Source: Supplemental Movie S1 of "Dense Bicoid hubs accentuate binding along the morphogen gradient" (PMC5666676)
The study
The authors use lattice light-sheet microscopy (sheet about 400 nm thick) in living early Drosophila melanogaster embryos to follow the transcription factor Bicoid, which forms a concentration gradient from anterior to posterior, and ask how it interacts with chromatin in nuclei along that axis.

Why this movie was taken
It shows the raw imaging data at different positions along the embryo. The fly line is yw; his2av-mrfp1; bcdE1, egfp-bcd, in which all the Bicoid is eGFP-labelled. Grey level is Bicoid-eGFP fluorescence, excited at 488 nm; the histone-RFP marker does not appear to be shown. Three panels, labelled Anterior, Middle and Posterior from left to right. Exposure is probably 100 ms with a frame every 105 ms (the printed clock fits this), which blurs fast-moving molecules; many stored frames may be duplicates. The clock, in ms, reads 62790 near the end. No scale bar; camera sampling was 100 nm per pixel, but whether the file keeps it is unsure.

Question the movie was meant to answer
What does the Bicoid-eGFP signal look like at each position, can individual molecules be detected there, and does this change during imaging?

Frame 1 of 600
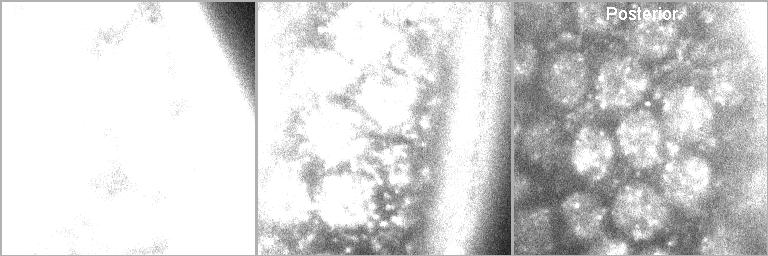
The embryo is a syncytial blastoderm, in which nuclei share one cytoplasm beneath the surface. Bicoid is translated from maternal mRNA at the anterior pole, spreads and is degraded, forming a gradient. Nuclei import it, and its homeodomain binds enhancers of targets such as hunchback. The experiment asks how these encounters with chromatin differ where Bicoid is abundant or scarce, and whether single molecules can be resolved.

At the start, the gradient is already established. Bicoid-eGFP saturates nearly all the anterior tissue, hiding nuclear outlines; mid-embryo nuclei are also saturated but stand apart from dimmer cytoplasm; posterior nuclei are weaker, with internal texture. This ordering fits the gradient, though clipping, and possibly unequal display scaling, prevents measuring its steepness. The rounded nuclei, brighter than their surroundings, suggest interphase, with intact envelopes retaining imported Bicoid.

Posterior nuclei hold grainy bright patches even where Bicoid is scarce, so its distribution there may be uneven. One frame cannot distinguish bound molecules or local clusters from noise. Puncta between nuclei could be autofluorescent yolk or vesicles, and the broad bright band along the mid-embryo edge could be vitelline-membrane autofluorescence or peripheral cytoplasm. At this density, overlapping fluorophores conceal individual molecules in the anterior and middle nuclei; bleaching may later thin them enough to resolve.

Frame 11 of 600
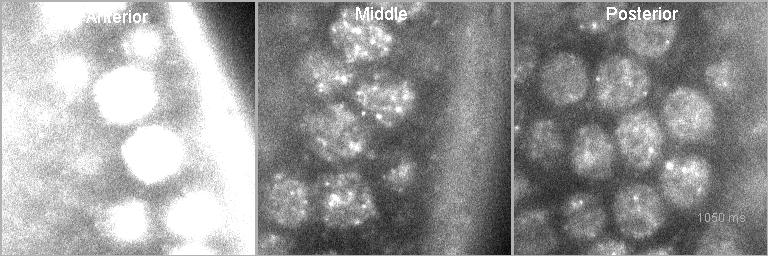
The Bicoid-eGFP pool is bleaching, so discrete binding-like signals emerge within about a second. Loss of protein is an unlikely cause, because Bicoid's half-life is about 26 minutes (PMC6121778). The fall is steepest in the first 210 ms, when mid-embryo cytoplasm darkens and most puncta between nuclei vanish; those puncta were probably fast-bleaching autofluorescence or vesicles. Nuclei stay brighter than cytoplasm, supporting intact import.

Mid-embryo nuclei now break up into bright spots over a diffuse haze. During a 100 ms exposure, free Bicoid should blur into haze, while molecules held on chromatin stay sharp. Most spots rearrange between frames, as expected for brief binding, though bleaching and noise also contribute. A few places behave differently: signal stays or keeps returning for most of this second inside the margin of the small mid-embryo nucleus and near the rim of at least one larger one, perhaps longer-lived molecules or local clusters being revisited.

Anterior nuclei become distinct but remain saturated, since far more Bicoid is present. Posterior nuclei dim less and show sparser spots, one of them near a nuclear rim throughout, so binding probably occurs even where Bicoid is scarce.

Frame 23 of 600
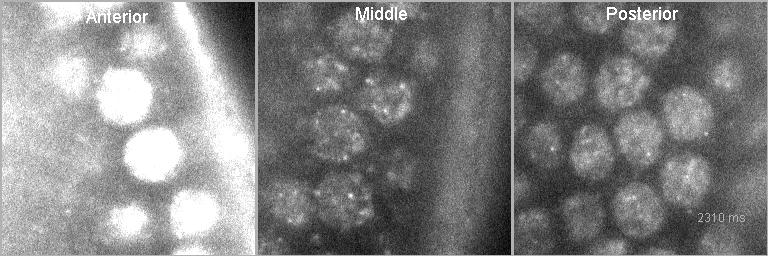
Bicoid's contacts with chromatin are turning over quickly while the fluorescent pool keeps bleaching, now more gradually. Mid-embryo nuclei lose about a quarter of their brightness and their crowded spots thin to more isolated points, making single-molecule detection more plausible. Most points are gone or elsewhere 210 ms later, as expected if Bicoid binds briefly, although bleaching and movement out of the thin sheet would also end a signal.

Regions near the rims of two mid-embryo nuclei behave differently: a patch stays or returns at each, varying in brightness, throughout these 1.3 s. Repeated visits to a local cluster would probably explain this better than one fixed molecule.

Posterior nuclei lose about an eighth of their brightness and still show sharp points, with one rim site repeatedly bright. They now look as bright as, or brighter than, mid-embryo nuclei; the gradient cannot reverse in two seconds, so unequal bleaching or scaling must contribute. The brightest anterior nuclei remain clipped, while fainter neighbours begin to show texture.

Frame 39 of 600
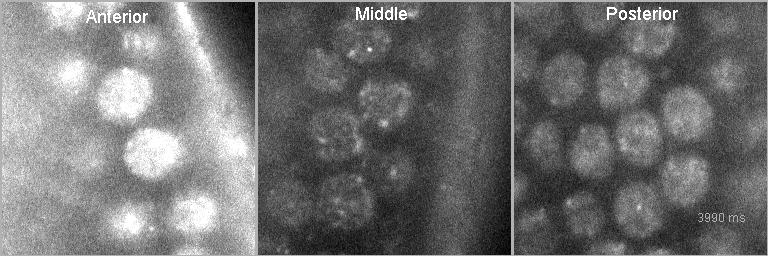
Bleaching is now thinning even the anterior Bicoid pool enough to show the inside of those nuclei. Over these 1.7 s the two brightest go from solid white to a mottled texture, and the surrounding cytoplasm dims too. Uneven chromatin occupancy could produce the mottling, but so could photon noise, and no point inside them can be assigned to one molecule. They stay well above the cytoplasm, so Bicoid remains concentrated in nuclei while its fluorophores are lost.

Mid-embryo nuclei keep producing new points at changing places, even as their haze fades by about a fifth, while the two rim patches hold signal in most frames. The sheet lights only a thin slice of each nucleus, so unbleached Bicoid probably diffuses in from above and below and binds there, sustaining these signals.

Posterior nuclei dim by about an eighth and look smoother. Most of their sharp points are brief, but one in a lower nucleus stays for about 1.3 s, long enough for a stable contact or repeated visits to one place. Their remaining haze is probably mobile Bicoid plus some autofluorescence, which this channel cannot separate.

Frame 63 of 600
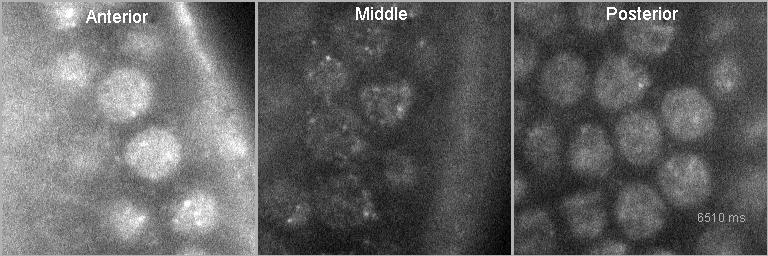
Bleaching has now brought the anterior nuclei to the stage the mid-embryo nuclei passed in the first seconds: the bulk Bicoid-eGFP signal drops below saturation and local signals begin to stand out. Over these 2.5 s the two largest nuclei fade steadily to a grainy haze, with occasional rim points that do not persist, while a lower neighbour ends with several distinct spots. These could be bound molecules or small groups; the haze is still too dense to tell.

Mid-embryo nuclei fade by about another fifth, towards the level of the cytoplasm, so several are recognisable mainly by their spots. Because haze and spots still mark the nuclear areas, Bicoid probably remains nuclear and keeps contacting chromatin. Most spots change between views 420 ms apart, but one nucleus repeatedly brightens along the same side, with gaps, which fits revisited sites better than one fixed molecule.

Posterior haze falls by about an eighth, more slowly than mid-embryo haze. Autofluorescence, a different light dose or slower replacement of bleached Bicoid could each account for that. The sharp point noted there last time is gone 420 ms later, and others appear sporadically.

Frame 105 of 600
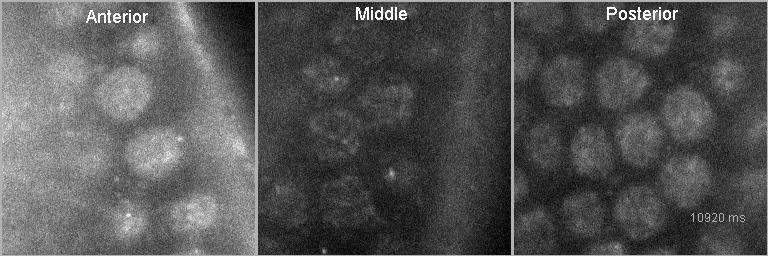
Detectable Bicoid contacts are becoming rarer as bleaching slows, and the anterior nuclei now begin to yield isolated points. Over these 4.4 s the largest anterior nuclei fade gradually, and single points appear near their rims at different places, none lasting between views 0.7 s apart. The small nucleus below ends with one sharp spot over its thinned haze, the best anterior candidate yet for a single bound molecule.

Mid-embryo nuclei now show only a few points at a time. Just inside the margin of one small nucleus, a bright spot appears, fades, then returns about 3 s later at nearly the same place. Local revisiting could explain this, but so could blinking or a molecule leaving the thin sheet.

Posterior nuclei briefly show two sharp points in one nucleus, so contacts continue there. Their haze now falls by about 18%, as fast as in the other two regions. Most of it is therefore a bleaching fluorophore, probably mobile Bicoid-eGFP, although a share from autofluorescence or bleed-through of histone-RFP is not excluded.

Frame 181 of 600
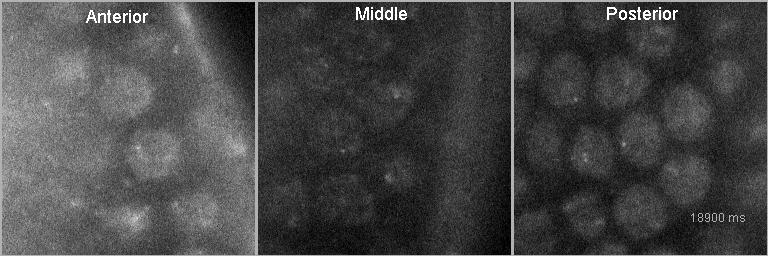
Bicoid keeps making brief contacts in all three regions, and they stand out better as bleaching lowers the nuclear haze by about a fifth. Over these 8 s the largest anterior nuclei fade towards cytoplasmic level; in one, a sharp point appears and is gone 1.4 s later, and another marks the opposite side at the end. A broader patch on one side of that nucleus recurs over several seconds, more like locally enriched Bicoid than a single molecule.

In the mid-embryo, an intense point inside one nucleus vanishes within 1.3 s, whereas signal keeps returning just inside the margin of the small nucleus. Its recurrence over about 8 s strengthens the case for a revisited site or cluster, though a blinking or slowly moving particle remains possible.

The posterior gives the clearest long contact: well inside one small nucleus, a sharp point holds its place for about 1.4 s, from 16.9 s. Other work puts Bicoid's longer, specific binding at about 2.3 s on average (PMC6307861), so a bound molecule is plausible. Three other posterior nuclei end with points, mostly nearer their edges, so detectable Bicoid persists there despite its scarcity.

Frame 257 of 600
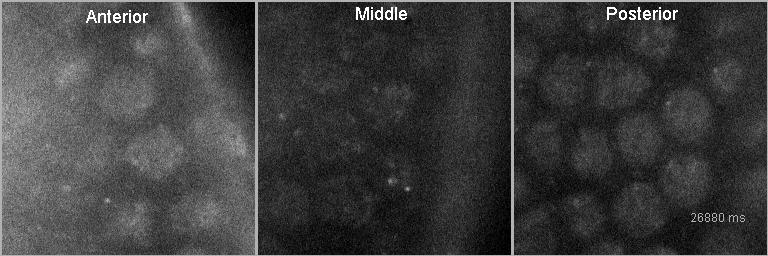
Bicoid's detectable contacts stay brief as its haze declines slowly, but some sites keep attracting signal. At the margin of the small mid-embryo nucleus, the recurring spot weakens, is barely detectable around 24-25.5 s, then returns within a few pixels of its earlier place with a second point nearby. A neighbouring nucleus also shows points repeatedly at one corner over about 4 s. Recurrence after gaps fits repeated binding in locally favoured chromatin, although blinking or movement through the thin sheet could mimic it.

In the anterior, an exceptionally bright point appears at or just outside a large nucleus's rim and is absent about 1.3 s before and after; another ends up between nuclei. A sharp point is therefore not proof of chromatin binding: these could be small aggregates or autofluorescent particles. As mid-embryo outlines fade, assigning points to nuclei also becomes less certain.

The posterior points seen at the start are gone 1.4 s later, and only scattered ones follow, consistent with short-lived contacts where Bicoid is scarce.

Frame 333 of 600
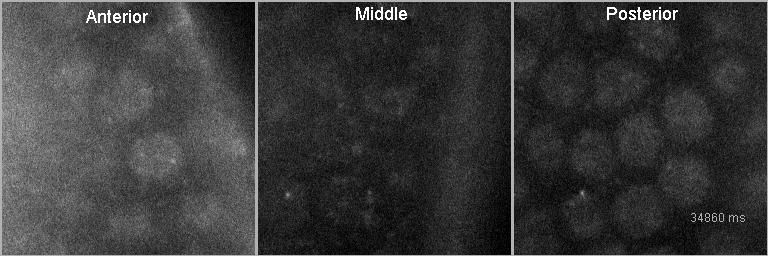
Bicoid-eGFP has settled into a sparse regime: the nuclear haze falls by only about a tenth over these 8 s, while contacts still appear and vanish between views about 1.3 s apart. The anterior nuclei now show this too. The lower large nucleus gains several points near its rim, loses them, gains two more near but not exactly at the earlier positions, and ends with one on the opposite side. Changing positions suggest different molecules binding in turn. A small neighbouring nucleus keeps a brighter patch with shifting points, so Bicoid may be locally enriched there.

Mid-embryo contacts fluctuate from several per nucleus to almost none, as expected when few fluorescent molecules remain. At the small nucleus's margin, signal returns around 28 and 31 s but is not evident in the last three views, so any favoured site is occupied only intermittently.

Posterior nuclei are mostly free of points, and contacts there are clearly rarer than before. Yet around 28.5 s one nucleus holds a sharp interior point for about 0.9 s, a good candidate for chromatin-bound Bicoid. A brighter spot appears at a lower nucleus's edge in the last 0.2 s; its marginal position leaves chromatin binding uncertain.

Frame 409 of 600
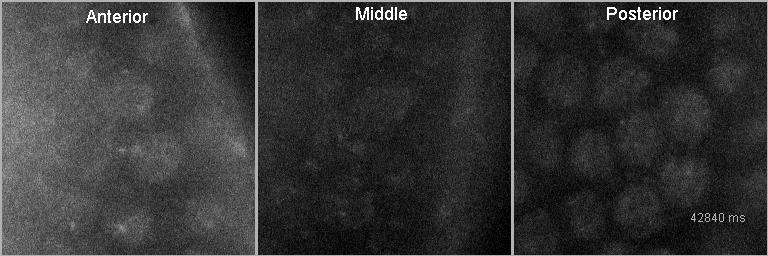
Bicoid remains in the sparse regime, with nuclear haze falling by up to a tenth while brief contacts continue in all three regions. The clearest event is in the mid-embryo, at one spot just inside the rim of a nucleus. It is the same place, allowing for slight movement of the nucleus, that kept brightening in the first seconds. Signal is detectable there in almost half of the frames in this interval, against about one in a hundred at a typical place in that nucleus, but in bursts of a few tenths of a second separated by gaps. That pattern fits a locally enriched domain visited by successive Bicoid molecules better than a steadily glowing particle. Elsewhere most points last a single exposure, though one stays about 1.4 s near a nuclear edge.

In the anterior, the small lower nucleus repeatedly shows points or a patch. One is intense near 40.2 s, then falls to a diffuse patch, and signal sharpens again at the end. Such recurrence suggests locally enriched Bicoid, although the brightest moment could be several molecules or a passing aggregate. The larger nuclei show only shifting patches, and two points end at or outside one's edge.

In the posterior, the marginal spot lasts about 0.6 s in all and is then gone. Near 41.5 s a sharp point appears well inside another nucleus, absent 1.3 s before and after; its interior position makes chromatin binding more likely.

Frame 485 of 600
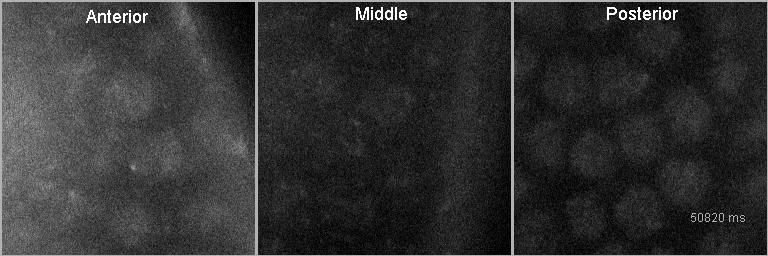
Bicoid keeps making brief contacts as its nuclear haze creeps down by a few per cent to a tenth. The posterior shows them best: near 46.8 s sharp points mark three neighbouring nuclei at once, some well inside them, and two hold their place for about 0.4 s, yet all are gone 1.4 s later. Because these nuclei do not act together before or after, the coincidence is probably chance.

In the anterior, the small lower nucleus carries points or a patch until about 47 s, then fades to plain haze. Fewer fluorescent molecules visiting the site, bleaching or drift out of the sheet could each explain that, so the enriched domain need not have dissolved. At the rim of the lower large nucleus a bright point appears near 46.8 s and again near 50.7 s within about 0.2 µm of the same place, then about 1 µm away in the next frame. A revisited peripheral site, or a particle beside the nucleus, would both fit.

The mid-embryo rim site still lights up in bursts at nearly the same place, though less often than before. Its long persistence, unlike the vanishing points nearby, fits a repeatedly occupied cluster within that nucleus.

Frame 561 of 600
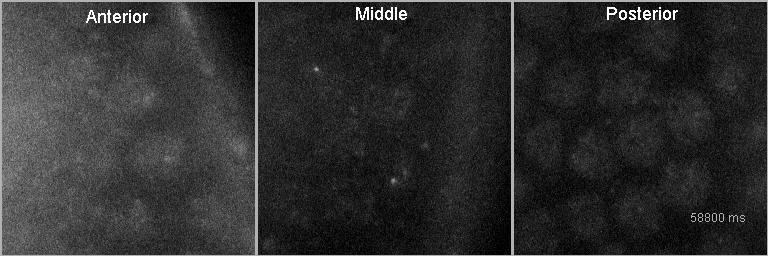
Bicoid keeps contacting chromatin intermittently in the sparse regime, and one anterior site now recurs more convincingly. The small lower nucleus regains a bright patch near 52.2 s, a point near 54.5 s and an intense point near 56.2 s, all within a few tenths of a micrometre, with haze between. Its local signal is intermittent, probably from repeated occupancy of a favoured region, although sample drift or blinking is not excluded. Another small anterior nucleus shows two close points near 54.8 s that are gone 1.4 s later, and both large nuclei end with a point each. The point on the rim of the lower large nucleus returns for single exposures near 51.2 and 54.6 s on the same flank, which favours a revisited peripheral site.

In the mid-embryo, bright points repeatedly mark one nuclear area, but at shifted positions, suggesting successive molecules rather than one fixed particle. The long-lived rim site in the neighbouring nucleus still flickers.

Posterior nuclei show few points. One near 53.4 s lies at a nuclear edge, but a sharp point well inside a lower nucleus holds for about 0.3 s near 56.4 s, a better candidate for bound Bicoid. A faint punctum recurs between posterior nuclei, so not every local signal is chromatin binding.

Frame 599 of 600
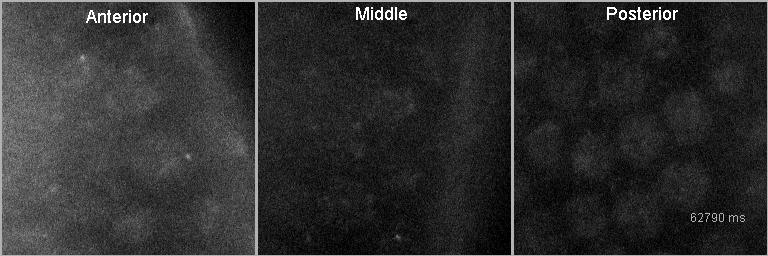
Bicoid ends the minute with few detectable contacts and nuclear haze essentially level. In the anterior, the small lower nucleus shows sharp points at almost the same place at 59.4 and 60.8 s, with little between and only haze at the end, supporting a favoured region occupied in turns. The upper large nucleus repeatedly brightens along one flank until 61.4 s, then loses that patch, so occupancy there also seems intermittent. A final sharp point sits just outside the lower large nucleus, leaving binding unlikely.

The two bright mid-embryo points are gone by the next exposure or two, as expected for short binding, though bleaching or leaving the sheet could also end them. Points are now no more frequent inside mid-embryo nuclei than between them, and the brightest, near 60 and 62.5 s, last about 0.5-0.9 s in the cytoplasm. Those are probably particles or aggregates rather than chromatin contacts. Inside the nuclei, the long-lived rim site still lights up occasionally. A posterior nucleus shows one brief point near 59.4 s.

Nuclei remain rounded throughout, consistent with interphase. Bleaching therefore reveals candidate single molecules in all three regions, but identifying bound Bicoid and its true residence time would need tracking and bleaching correction.

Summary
Bicoid made from maternal mRNA at the anterior pole spreads through the shared cytoplasm, enters nuclei and binds target enhancers. At the start, Bicoid-eGFP saturates most anterior tissue and the mid-embryo nuclei, while posterior nuclei are dimmer, as expected for an established gradient. Bleaching, rather than protein loss, causes the rapid fall that follows, since Bicoid's half-life is about 26 minutes (PMC6121778). Mid-embryo nuclei resolve into spots over haze within about a second. Anterior nuclei stay clipped until about 4 s and yield isolated points by roughly 9-11 s.

From about 19 s to 62.8 s, nuclear haze declines slowly but never stops, losing a further 40-50%. Most detectable points (about 70-90%) last a single 0.1 s exposure and over 90% last 0.3 s or less, while a few hold their place for 1-2 s. Sharp points inside nuclei are probably Bicoid held on chromatin during the exposure, whereas mobile molecules blur into haze. Some places within nuclei regain signal again and again, two of them in mid-embryo nuclei across the whole minute, suggesting enriched domains visited by successive molecules. Contacts become much rarer in the middle and posterior as fluorophores are lost. Nuclei stay rounded, consistent with interphase.

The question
The movie answers the question partly. It clearly shows different starting signals: saturation in the anterior, saturated nuclei in dimmer cytoplasm mid-embryo, and weaker, grainy nuclei in the posterior (frame 1). It also clearly shows change during imaging: bleaching reveals mid-embryo spots by frame 11, anterior texture by frame 39 and isolated anterior points by frame 105. Candidate single molecules appear in all three regions, including points well inside posterior nuclei that last 1.4 s (frames 162-175) and 0.9 s (frames 268-276). Until the last few seconds, points are several times denser inside nuclei than between them; by the end, in the middle and posterior, they are not. However, no single-step bleaching analysis proves that each point is one molecule, and some bright ones lie outside nuclei. Clipping, unequal bleaching and unknown display scaling prevent comparison of concentration, binding frequency or residence time.

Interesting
1. Signal returns at fixed places near the rims of two mid-embryo nuclei throughout the minute, at the margin of a small mid-embryo nucleus for about 50 s, and in a small lower anterior nucleus (about 10-61 s). At one rim, signal is present in almost half of the frames at 35-43 s, against about 1% at a typical place in that nucleus, yet in bursts with gaps. In other work Bicoid forms clusters that come and go over about 2 s and overlap its targets (PMC10942473), and its binding is enriched in Zelda hubs (PMC6307861). Confidence is high for recurrence, moderate for successive molecules, low for what marks the place. Tracking sparsely labelled Bicoid alongside a tagged hunchback locus, with a DNA-binding mutant as control, would test this.

2. Posterior nuclei show interior points despite scarce Bicoid, three neighbouring nuclei at once near 46.8 s, and one nucleus keeps a brighter rim site for about 20 s. Local concentration or accessible chromatin might sustain binding there; Zelda hubs are reported to enrich and stabilise Bicoid binding most strongly in the posterior (PMC6307861). Confidence is moderate that contacts occur, low about the cause here. Bleaching-corrected contact counts per nucleus, an embryo without eGFP, and loss of Zelda would help.

3. Posterior nuclear haze bleaches about half as fast as mid-embryo haze in the first 2.5 s, at the same rate by 6-11 s, and faster later, so both end near a fifth of their 1 s level. Its nucleus-to-cytoplasm ratio stays near 1.7-1.8 while the mid-embryo ratio falls from about 1.7 to 1.3. A large unbleachable background is therefore unlikely, but histone-RFP bleed-through, different illumination or slower exchange of Bicoid remain possible. Confidence is moderate for the difference, low for any cause. Imaging embryos carrying only histone-RFP or only eGFP-Bicoid at matched power, plus photobleaching recovery measurements, would separate these.

